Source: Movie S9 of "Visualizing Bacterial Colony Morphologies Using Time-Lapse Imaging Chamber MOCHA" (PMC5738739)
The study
The authors build a humidified chamber, with a camera looking straight down, for filming microbial growth on agar over long periods. It uses a double-decker dish: two stacked glass petri dishes, in which a paper wick carries water from the lower dish to the agar in the upper one.

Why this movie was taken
It compares two set-ups, shown one after the other, about 30 s each: first a standard agar plate, then a double-decker plate with the same bacteria. Arthrobacter agilis, Nesterenkonia sp., Bacillus pumilus and Deinococcus radiodurans were spotted on the agar; the text lists them clockwise from top left for the first plate, but whether this order holds for the second is unsure. There is no stain or fluorescent reporter; this is ordinary colour photography. A timer and a thermometer lie beside the dish. The general method gives one picture every 10 min; the exact interval and length of each half are not stated, and there is no scale bar.

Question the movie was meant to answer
How do the agar and the four bacterial spots change over time on each type of plate?

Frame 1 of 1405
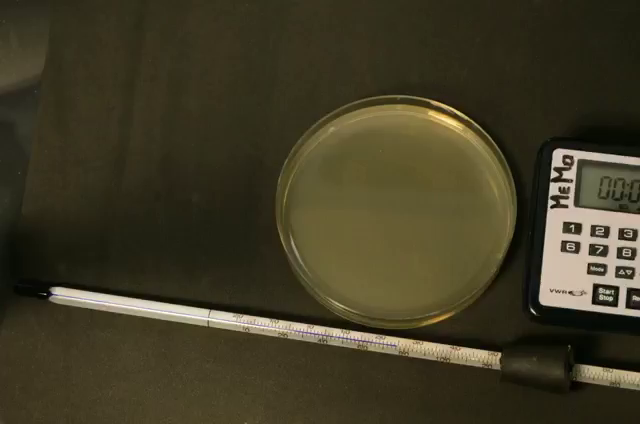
Four bacterial populations are at the very start of growth on a standard agar plate, still too sparse or thin to be seen. The agar is a water-filled gel that feeds them from below: cells draw nutrients and water through their base and oxygen from the air above, divide, and pile up into colonies. As a colony widens, its edge usually keeps the best access to fresh nutrients. In other work, Arthrobacter agilis and Deinococcus radiodurans make red to pink carotenoids, Nesterenkonia is often yellowish, and Bacillus pumilus is usually pale and can spread by motility. Without stain, pigment and the light scattered by dense cells are what will reveal each spot.

The experiment probes water supply. This plate has no wick, so evaporation should thin the gel, concentrate its salts and eventually limit growth; the later double-decker plate replaces that water.

For now the gel looks fully hydrated: it is smooth and even, and reaches the dish wall with no cracks or retreating edge. The timer appears to be near zero and the thermometer reads roughly 25 °C, a temperature that should permit growth. No colony is distinguishable, which fits freshly spotted cells that have yet to multiply enough to scatter light.

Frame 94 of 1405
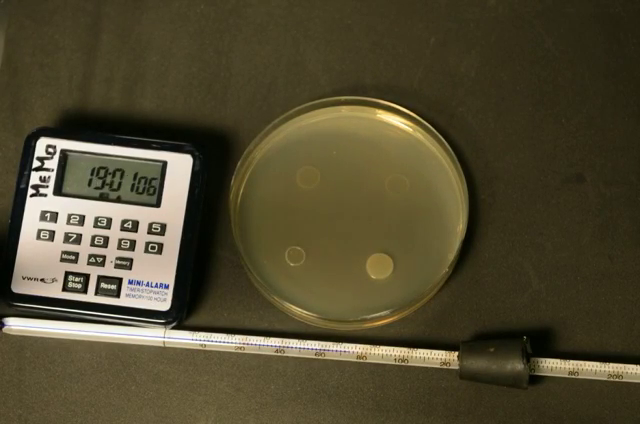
The four populations have left their invisible start at very different rates, and by about 19 h on the timer each has enough cells to scatter light. By the listed order, the fastest, nearest the thermometer and farther from the timer, is Bacillus pumilus. Its spot is faintly visible before 3 h, probably mostly as inoculum, then turns clearly opaque between about 9 and 13 h. Its outline barely widens, so the cells are mainly filling and thickening the original drop's footprint rather than swarming.

Arthrobacter agilis emerges around 13 to 16 h and Deinococcus radiodurans by about 16 h; Nesterenkonia is only a faint outline at 19 h. Slower division, longer lag or fewer starting cells could explain these delays. Deinococcus shows a bright rim around a thin centre, probably because the drying drop left more cells at its edge, with better nutrient access there perhaps adding to it.

No strong pigment shows yet, and the gel still reaches the wall, so water loss is not yet visibly limiting.

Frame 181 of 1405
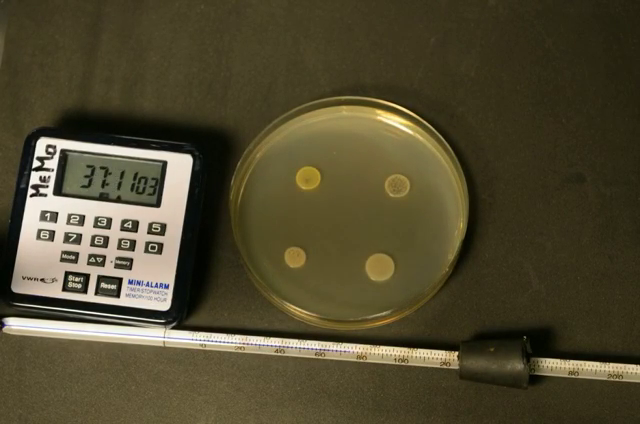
The three slow populations are now catching up, turning sparse inocula into dense colonies between about 19 and 37 h. Nesterenkonia, by the listed order, first thickens as a rim, then its interior fills after about 25 h with a grainy texture. That suggests scattered founder cells are each building a microcolony, and these have not yet fully merged. Deinococcus fills its thin centre earlier, in patches between about 22 and 28 h, and takes on a faint warm tint that fits early carotenoid.

The Arthrobacter spot thickens evenly instead, probably from more uniformly deposited cells, and turns yellow gradually, visibly by about 31 h and clearly by 37 h. Pigment lags behind visible growth, as is common when dividing cells slow down. Yellow is unexpected for red-forming A. agilis: early or altered pigmentation is possible, but so is a swapped label with Nesterenkonia.

Bacillus pumilus barely changes, so its fast phase is over, perhaps through local nutrient or oxygen limits. No colony spreads much beyond its drop. The gel still reaches the wall, though around Bacillus it becomes about a tenth darker, which could be an early sign of water loss.

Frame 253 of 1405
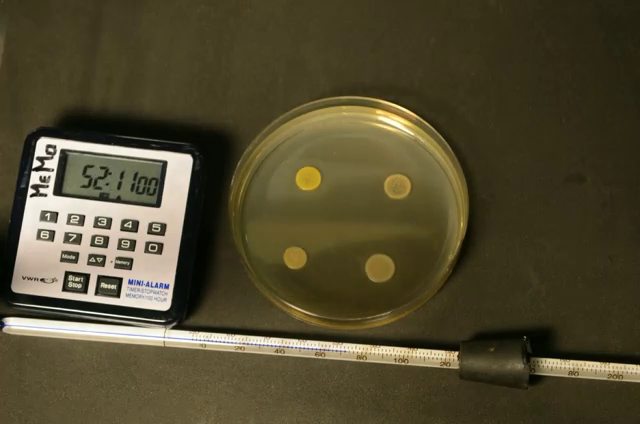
The gel is now changing under the Bacillus side of the plate, while the other three colonies keep maturing and widen a little. Between about 37 and 52 h the gel around Bacillus, by the listed order, loses roughly a third of its brightness, most strongly toward the thermometer side, while the mat outside the dish stays the same. Bacillus follows: it holds until about 43 h, then dims steadily. A thinning, drying gel that scatters less light would fit, although a change in how light crosses the dish is also possible.

Nesterenkonia and Deinococcus widen by about 7-8% and Arthrobacter by about 4%, so slow edge growth continues just beyond the original drops. Arthrobacter keeps gaining yellow pigment, which still fits slow-growing cells accumulating carotenoid but leaves the label doubtful. Nesterenkonia becomes warmer in tone and its grain softens, as if its microcolonies are thickening and merging.

The pale band and ring at 52 h are probably room light mirrored by the wet gel: a similar band appears at 0-2 h and 20-22 h, whenever the timer also brightens, and the matt colonies do not share it.

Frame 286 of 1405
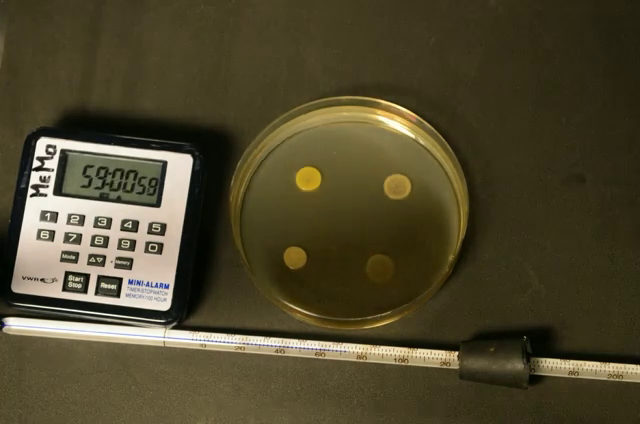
A dulling front now sweeps over the Bacillus pumilus colony, by the listed order, from the thermometer side to the far side. Its near half loses brightness first, by 54 h, and by 59 h the whole colony is barely distinguishable from the gel, without spreading. Starved cells turning dark would not explain this well: the surrounding gel began to darken hours earlier and over a wider area than the colony, and the darkening crosses the colony in one direction rather than starting at its oldest cells. A shared physical change, most likely drying of gel and colony, fits better; a change in how light crosses the dish remains possible.

A dark line now marks where the gel meets the dish wall, which fits a gel surface sinking as water leaves.

The other three colonies have not been overtaken: Arthrobacter and Nesterenkonia stay bright and are still widening very slightly, while Deinococcus, the next closest to the dark gel, begins to dim at about 56-59 h. The band and ring at 52 h have gone, as expected of a passing light.

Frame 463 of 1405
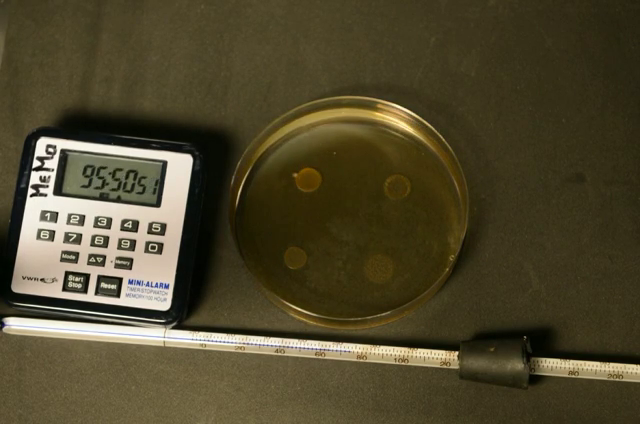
The front of physical change, most likely drying, overtakes the remaining colonies one by one. The dark boundary moves through the gel away from the Bacillus side, dulling Deinococcus by about 65 h, Nesterenkonia between about 68 and 74 h, and Arthrobacter last, from about 80 to 95 h. At 83 h it cuts straight across the Arthrobacter colony, leaving one side bright. If the dish is about 9 cm wide, the front moves roughly 1-1.5 mm per hour while staying fairly sharp, which is unlike a diffusing pigment.

All the colonies and the gel fall to a similar fraction, a little under half, of their earlier brightness whatever their species, so one shared cause is more likely than four biological responses. Drying colonies probably flatten and scatter less light, and Arthrobacter's turn to orange-brown could be its existing carotenoid seen with less scatter. Changed illumination could contribute, but a small pale outgrowth on Arthrobacter's edge dims by only about a fifth, so a simple shadow is unlikely.

That outgrowth, perhaps a variant or contaminant, enlarges from about 62-65 h until about 83 h, stopping as the front arrives. Arthrobacter itself widens by a few percent, so some growth probably continued until then.

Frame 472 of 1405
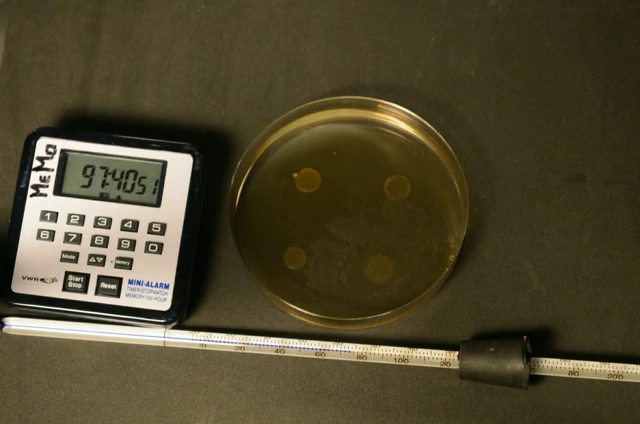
The four populations show no new growth between about 96 and 98 h: each keeps its outline, and no colony gains lasting pigment. This fits cells that are largely stationary on an exhausted, probably drying gel, although two hours is short for such slow populations. Arthrobacter still darkens slightly, as the front finishes crossing it.

The pale veil over the gel at about 96.5 and 97 h, gone by 97.7 h, is most likely room light rather than fog, because the timer brightens in the same pictures. The gel brightens far more than most of the colony surfaces, so Deinococcus loses contrast against it and then looks as before. The veil therefore says nothing about vapour in the dish.

It does probe the surface. At 0-2 h and 20-22 h the fresh, wet gel mirrored the same kind of light as a sharp-edged band. Now most of it comes back diffuse and grainy, so the surface has probably lost its smooth, wet flatness. That supports lasting drying as the cause of the dark front, and weighs against fog clearing from a lid.

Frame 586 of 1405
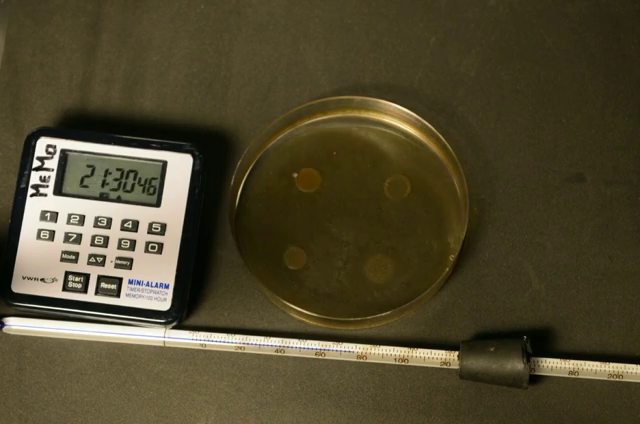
The four populations remain stationary for about another day, while the dulling front finishes its crossing. The timer passes its 100 h limit and restarts, so 21.5 h now means about 121.5 h. The gel at the far side of the plate, the last still bright, darkens until about 103 h, and the bright band at the far wall fades and narrows with it. From then on gel and colonies stay dull, so the front left a lasting change, most likely drying, rather than a passing veil.

No colony clearly widens. The pale outgrowth on Arthrobacter keeps the size it had reached by about 83 h. Arthrobacter turns slightly browner until about 110 h and then holds, which could be the last of its drying rather than new pigment synthesis. Nesterenkonia, Deinococcus and Bacillus keep the same tone throughout, with Nesterenkonia's rim still distinct from its interior.

Such constancy fits cells that have stopped dividing, and gives no sign of lysis, though dormancy and death would look alike. The Bacillus grain is steady until a softening in the final picture. Water and nutrient limits probably act together here, and only the wick plate can help separate them.

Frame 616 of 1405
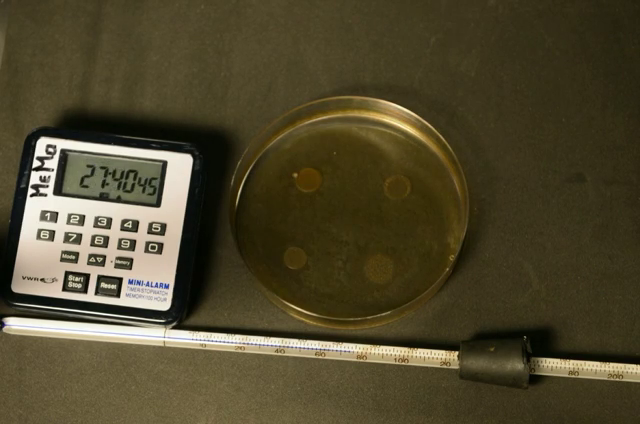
The four populations remain stationary from about 121.5 to 127.7 h. No colony widens or clearly gains pigment, and the pale outgrowth on Arthrobacter stays small, so any remaining division or death is too slow to alter the colonies visibly in six hours.

The only visible difference is in Bacillus, by the listed order: its grain, soft at 121.5 h, is distinct again at 127.7 h in the same footprint. Lysed or merged cells would not rebuild the same texture so quickly without growth. Room light crosses the plate at about 122 h, brightening the timer as well, and the grain sharpens again gradually afterwards, so the softening most likely belongs to the picture and not to the cells.

The mottling of the gel between Bacillus and Deinococcus persists, as a lasting surface texture would. The colonies' dullness does not reverse either, which favours a lasting change in gel and colonies, probably drying. The gel edge does not visibly retreat further, so any water loss now is slow. Stationary cells can survive like this, but the picture cannot show how many are still viable.

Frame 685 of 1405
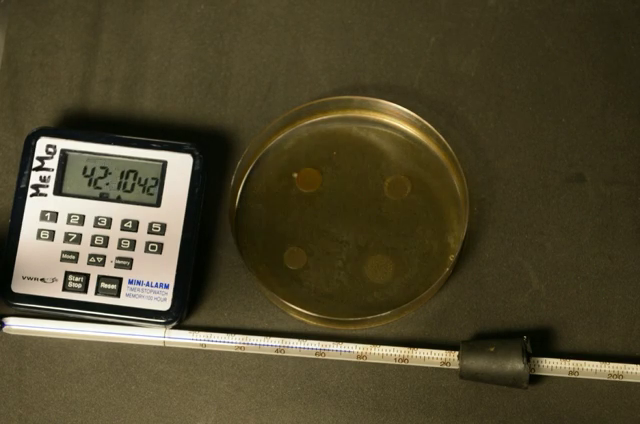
The four populations remain stationary from about 127.7 to 142.2 h: in more than 14 h no colony widens and Arthrobacter's pale outgrowth stays small. Because this is much longer than the last interval, it strengthens the case that growth has essentially stopped rather than merely slowed, though slow turnover, dormancy and death would look the same.

The tones do not move either. Arthrobacter holds the brown it had reached earlier, and Nesterenkonia's interior keeps the same small difference from its persistent rim, so there is no sign of new pigment synthesis, progressive lysis or further drying of the colonies. Bacillus keeps its grain within the same footprint for most of the interval and looks softer only in the last picture, too abruptly for cells to have rearranged.

The faint mottling between Deinococcus and Bacillus is unchanged, as expected of texture in a dried gel surface. The gel neither cracks nor visibly leaves the wall, so any further water loss is slow, and this plate alone cannot separate dryness from nutrient exhaustion.

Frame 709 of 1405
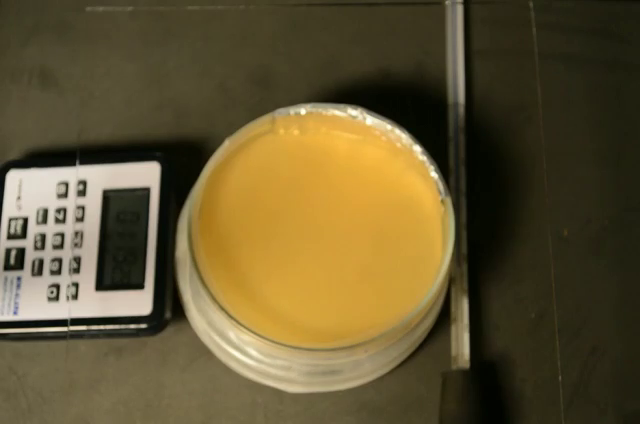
The first experiment ends with four stationary populations, and the second restarts with bacteria too sparse to see. On the standard plate, no colony widens up to about 145.2 h. The pale veil that lowers Deinococcus's contrast at about 142.7 h comes with a brighter timer and is gone by 143.3 h, so it is most likely room light on the gel; it leaves the colonies as they were and says nothing about remaining water.

The double-decker plate now carries a fresh, even gel that reaches the wall, with no distinguishable colonies. Newly spotted cells are probably adapting and starting to divide, as yet too few to scatter light or show pigment, though soft focus could hide faint spots. Below, the wick should draw up water to replace evaporation, keeping salts dilute and nutrients diffusing to the cells. The gel's brightness is not evidence of this, because gel depth, backing and lighting may also differ.

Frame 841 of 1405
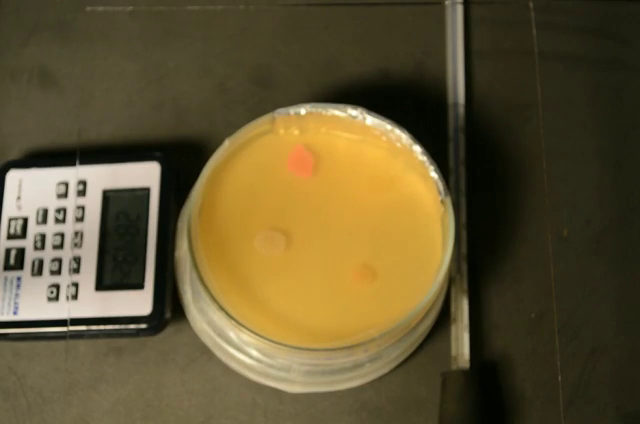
Three populations on the wicked plate have multiplied from invisible cells into colonies by about 28 h, each mostly filling its original drop's footprint. A pale one is barely detectable near 10 h and clear by 15 h. Its early rise and lack of pigment suggest Bacillus pumilus, though the order here is unconfirmed. Its raised look suggests cells piling up over a well-fed base.

The colony nearest the far wall shows a faint pink at 15 h and is strongly pink-red by 24 h. Pigment therefore accumulates alongside growth, probably as carotenoids, which help protect cells from oxidative damage. Arthrobacter agilis and Deinococcus both fit, Arthrobacter perhaps better. No colony reddened this strongly on the first plate; better hydration might contribute, but inoculum, labels or lighting could also differ. The third, orange-tinged colony emerges slowly from about 15–19 h. The fourth population is not yet clearly distinguishable.

Both plates first show dense growth at similar ages, so water was probably not limiting early; the wick's benefit should be tested later.

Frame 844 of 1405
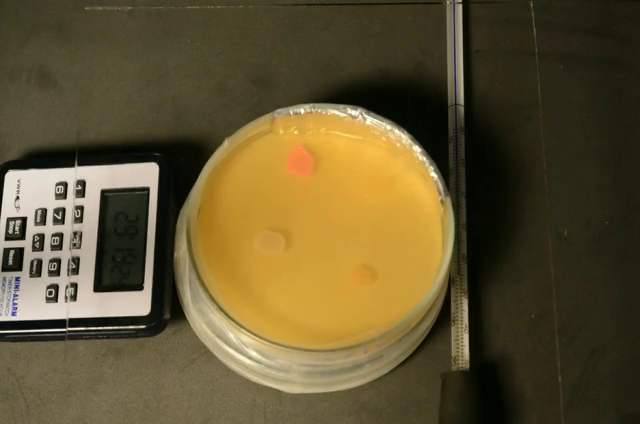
The visible populations do not measurably change in this short interval, which stays at about 28-29 h on the timer. The sudden sharpening comes from the camera refocusing, since the timer and thermometer sharpen with the colonies. Cells dividing over hours could not remodel three colonies at once this quickly.

The sharper view does refine the biology. The pink-red colony keeps an angular outline, probably set by how its drop spread and dried, so its cells have mainly thickened in place rather than expanding evenly outward. The pale colony is a smooth disc, and the shadow it casts on the gel persists in focus, which supports a raised colony with cells piling up. The orange-tinged colony remains compact.

The fourth population can now just be made out as a faint patch between the pink-red colony and the thermometer. Blur had therefore been helping to hide it, but it is still much thinner than the others; a long lag, slow division or few viable founders could explain that. The gel still reaches the wall, but it is too early to credit the wick.

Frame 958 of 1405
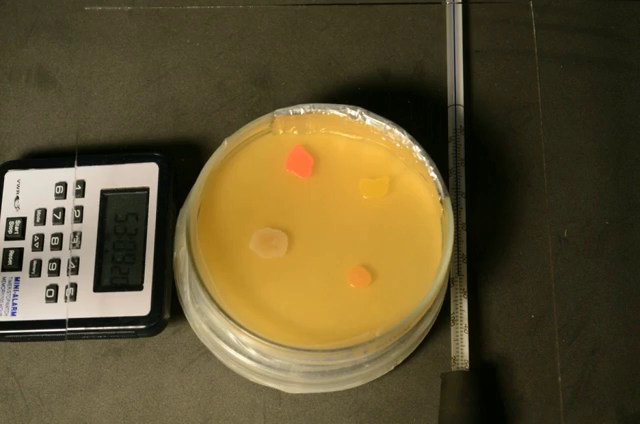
All four populations are now growing on the wicked plate, and the pale one is spreading as well as thickening. The fourth, between the pink-red colony and the thermometer, goes from a barely visible patch at about 29 h to a dense yellow colony by 45-53 h, so it was slow or sparsely seeded rather than inviable. Its yellow fits carotenoid-making Nesterenkonia; the pink-red colony still fits Arthrobacter, whose pink species make the carotenoid bacterioruberin (PMC8709818), and the orange one perhaps Deinococcus, though pigment alone cannot settle identities.

The pale colony, probably Bacillus, widens by about a fifth, from a smooth disc into a lobed one with a distinct rim and a darker centre, suggesting faster division or local motility at some parts of its edge. Moist agar could support both. The orange colony becomes denser and redder and slightly wider, while the pink-red one mainly deepens in pigment.

On the first plate, the Bacillus-listed colony widened by only about 4% between 25 and 52 h. The larger spread here hints at a wick benefit, but different inocula or agar depth could contribute. The gel shows no dulling front.

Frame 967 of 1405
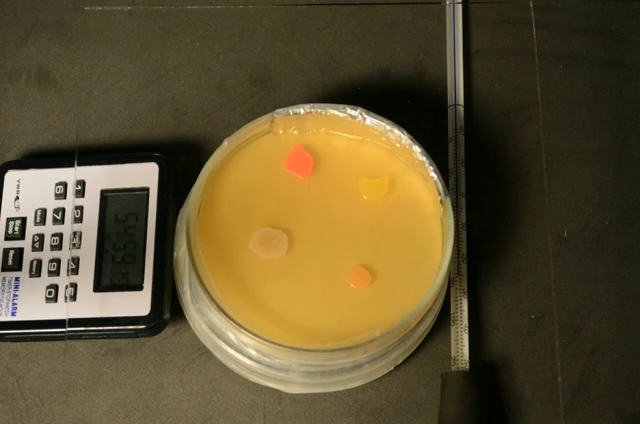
The four populations do not measurably change between about 53 and 55 h. Each colony keeps its outline, and the lobes and rim of the pale one, probably Bacillus, stay in place. That sets a limit on its spreading: the edge is probably creeping forward by slow division and local movement, since rapid swarming should have shifted it visibly within two hours. The pigmented colonies do not clearly deepen either, as expected if cells build up carotenoid over many hours.

The pale colony looks at most slightly duller, too little to separate from lighting or exposure, so it gives no sign of drying or lysis.

The age is informative, because Bacillus on the standard plate and the gel around it were already dulling before 55 h. Here no dark front crosses the gel, and the colonies remain distinct. That is consistent with the wick replacing lost water, but the following hours will be the better test.

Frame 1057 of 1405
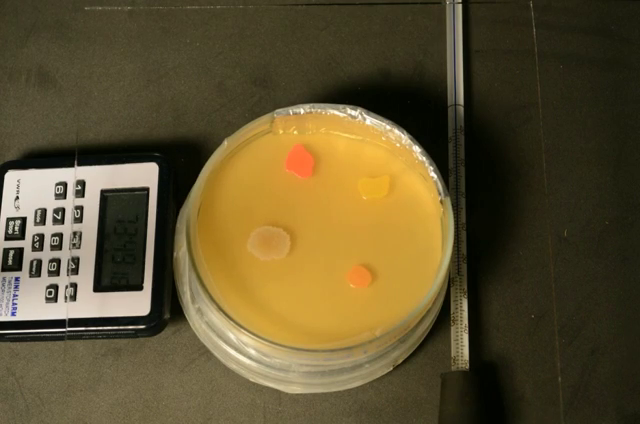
The pale population, probably Bacillus, is still expanding on the wicked plate between about 55 and 74 h, while the other three grow little in width. It widens by roughly a tenth, steadily rather than in a burst, and its few broad lobes give way to a finely scalloped rim. Many small groups of edge cells are probably advancing at slightly different rates, since those that reach fresh nutrients first keep their lead. Slow division with limited local motility would suffice. Its centre stays distinctly darker than its pale rim, so the oldest, probably most starved cells already form a different zone from the growing edge.

The orange colony keeps reddening slowly, probably by accumulating carotenoid, and the yellow one thickens a little. The pink-red colony is close to its final tone, so any further synthesis there is subtle.

This is the test I was waiting for: over these same ages, the dark front dulled three colonies on the standard plate. Here the gel stays even and no colony dulls, which strengthens the case that the wick is replacing lost water, although gel depth and lighting also differ.

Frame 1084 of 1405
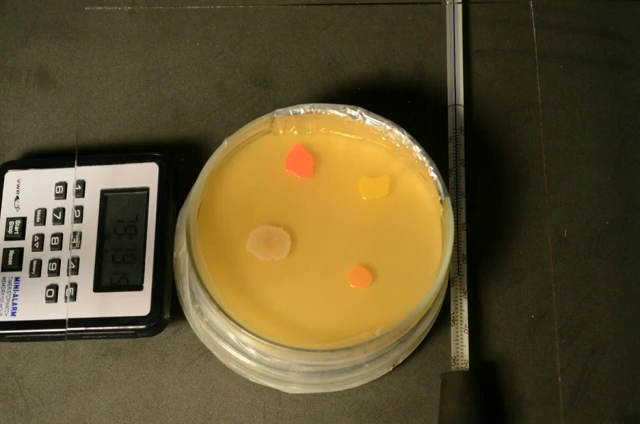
The pale population, probably Bacillus, is at most creeping outward between about 74 and 78 h. Its scalloped rim keeps the same pattern of notches and gains a barely measurable margin. Persistent notches fit edge cells advancing outward together by slow division; rapid swarming would have redrawn the rim in 4.5 h.

The browner centre still stands out against the paler rim. Older, starved cells there could be changing in density or entering sporulation, which this view cannot distinguish.

The three pigmented populations keep their outlines and strong colour, with no clear further growth or carotenoid build-up. At this age on the standard plate, the dark front had already dulled Bacillus, Deinococcus and Nesterenkonia. Here the gel stays even and reaches the wall, which remains consistent with the wick replacing lost water.

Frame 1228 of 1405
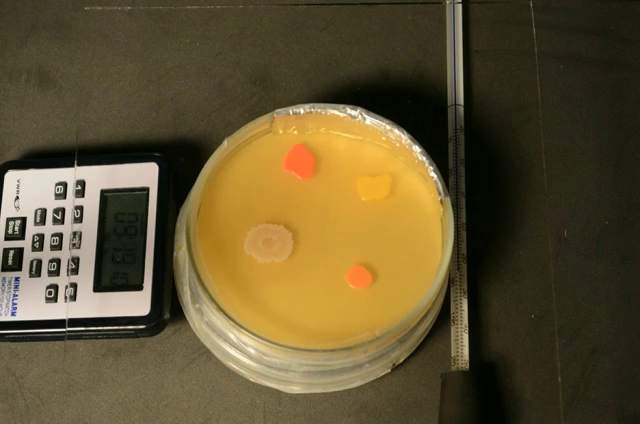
The pale population, probably Bacillus, keeps growing at its edge while its centre becomes a distinct zone, from about 78 to 108 h (the timer has restarted past 100 h). It widens by about another tenth, gradually and slightly more slowly than before. Its rim becomes more toothed, which fits small groups of edge cells competing for fresh nutrients.

The broad brown centre narrows into a small core, enclosed by a paler ring by about 96-103 h. A sharp ring inside the colony cannot come from lighting alone. Starved inner cells may be sporulating, lysing or changing in thickness, none of which this view can separate.

The pigmented populations are not idle either. The yellow colony widens by about a tenth and grows brighter, so its edge is advancing at a similar relative pace to the pale one. The orange colony barely widens but reddens steadily, probably as its cells accumulate carotenoid, and the pink-red one gains a few percent in width. Standard-plate colonies were dull and stationary at this age, so continued growth on even, undulled gel strengthens the case for the wick, though differences in gel depth or inoculum remain possible.

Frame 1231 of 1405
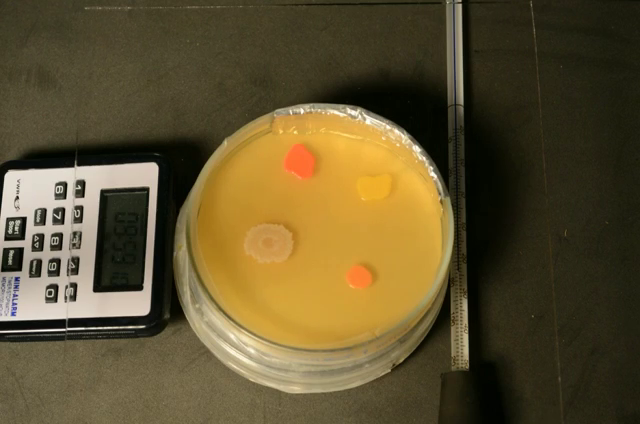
The four populations do not measurably change in this short step, well under an hour on the timer, from about 108 to 109 h. The pale colony, probably Bacillus, keeps the same toothed rim, inner ring and small brown core. Its edge took about 30 h to gain roughly a tenth in width, so slow division there would add far too little to see in this time. The unchanged pattern therefore argues against a burst of swarming or rapid lysis of the centre, but does not show that growth has stopped.

The pink-red, yellow and orange colonies also keep their outlines and pigment, as expected if carotenoid builds up over many hours. The gel remains even and still reaches the wall, with no dark front, which is consistent with continued water supply from the wick but adds no new test of it.

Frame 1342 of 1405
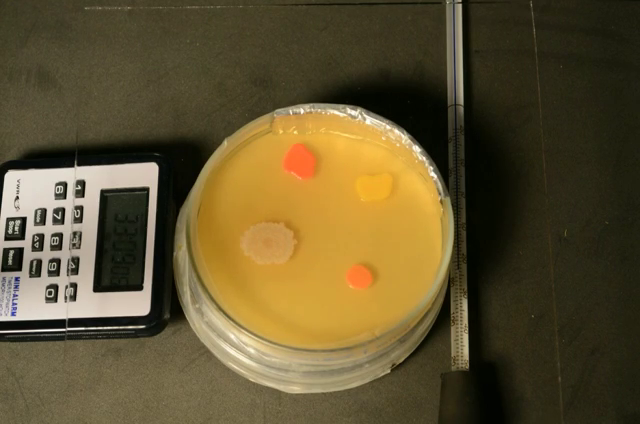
The pale population, probably Bacillus, is still advancing at its edge from about 109 to 133 h on the wicked plate. It widens by roughly another tenth, gradually and close to its earlier pace. If the dish is about 9 cm wide, the edge moves on average roughly 0.03 mm per hour, and up to about 0.05 along its longest axis. That fits division and pushing, perhaps with limited motility, whereas swarming bacteria in other work cover 2-10 mm per hour (PMC5296600). Its teeth lengthen, as expected if leading groups keep first access to fresh nutrients.

Inside, the ring around the brown core fades and the core becomes less distinct. The older zone is therefore still changing, perhaps through cell thickening, sporulation or lysis.

The yellow population also widens, by a little under a tenth, so slow edge growth is not confined to the pale one. The orange colony reddens slightly further, and the pink-red one barely changes. Standard-plate colonies were stationary and dull at these ages. Here the gel stays even, so sustained hydration remains the likeliest reason, though a deeper gel could also hold more nutrients.

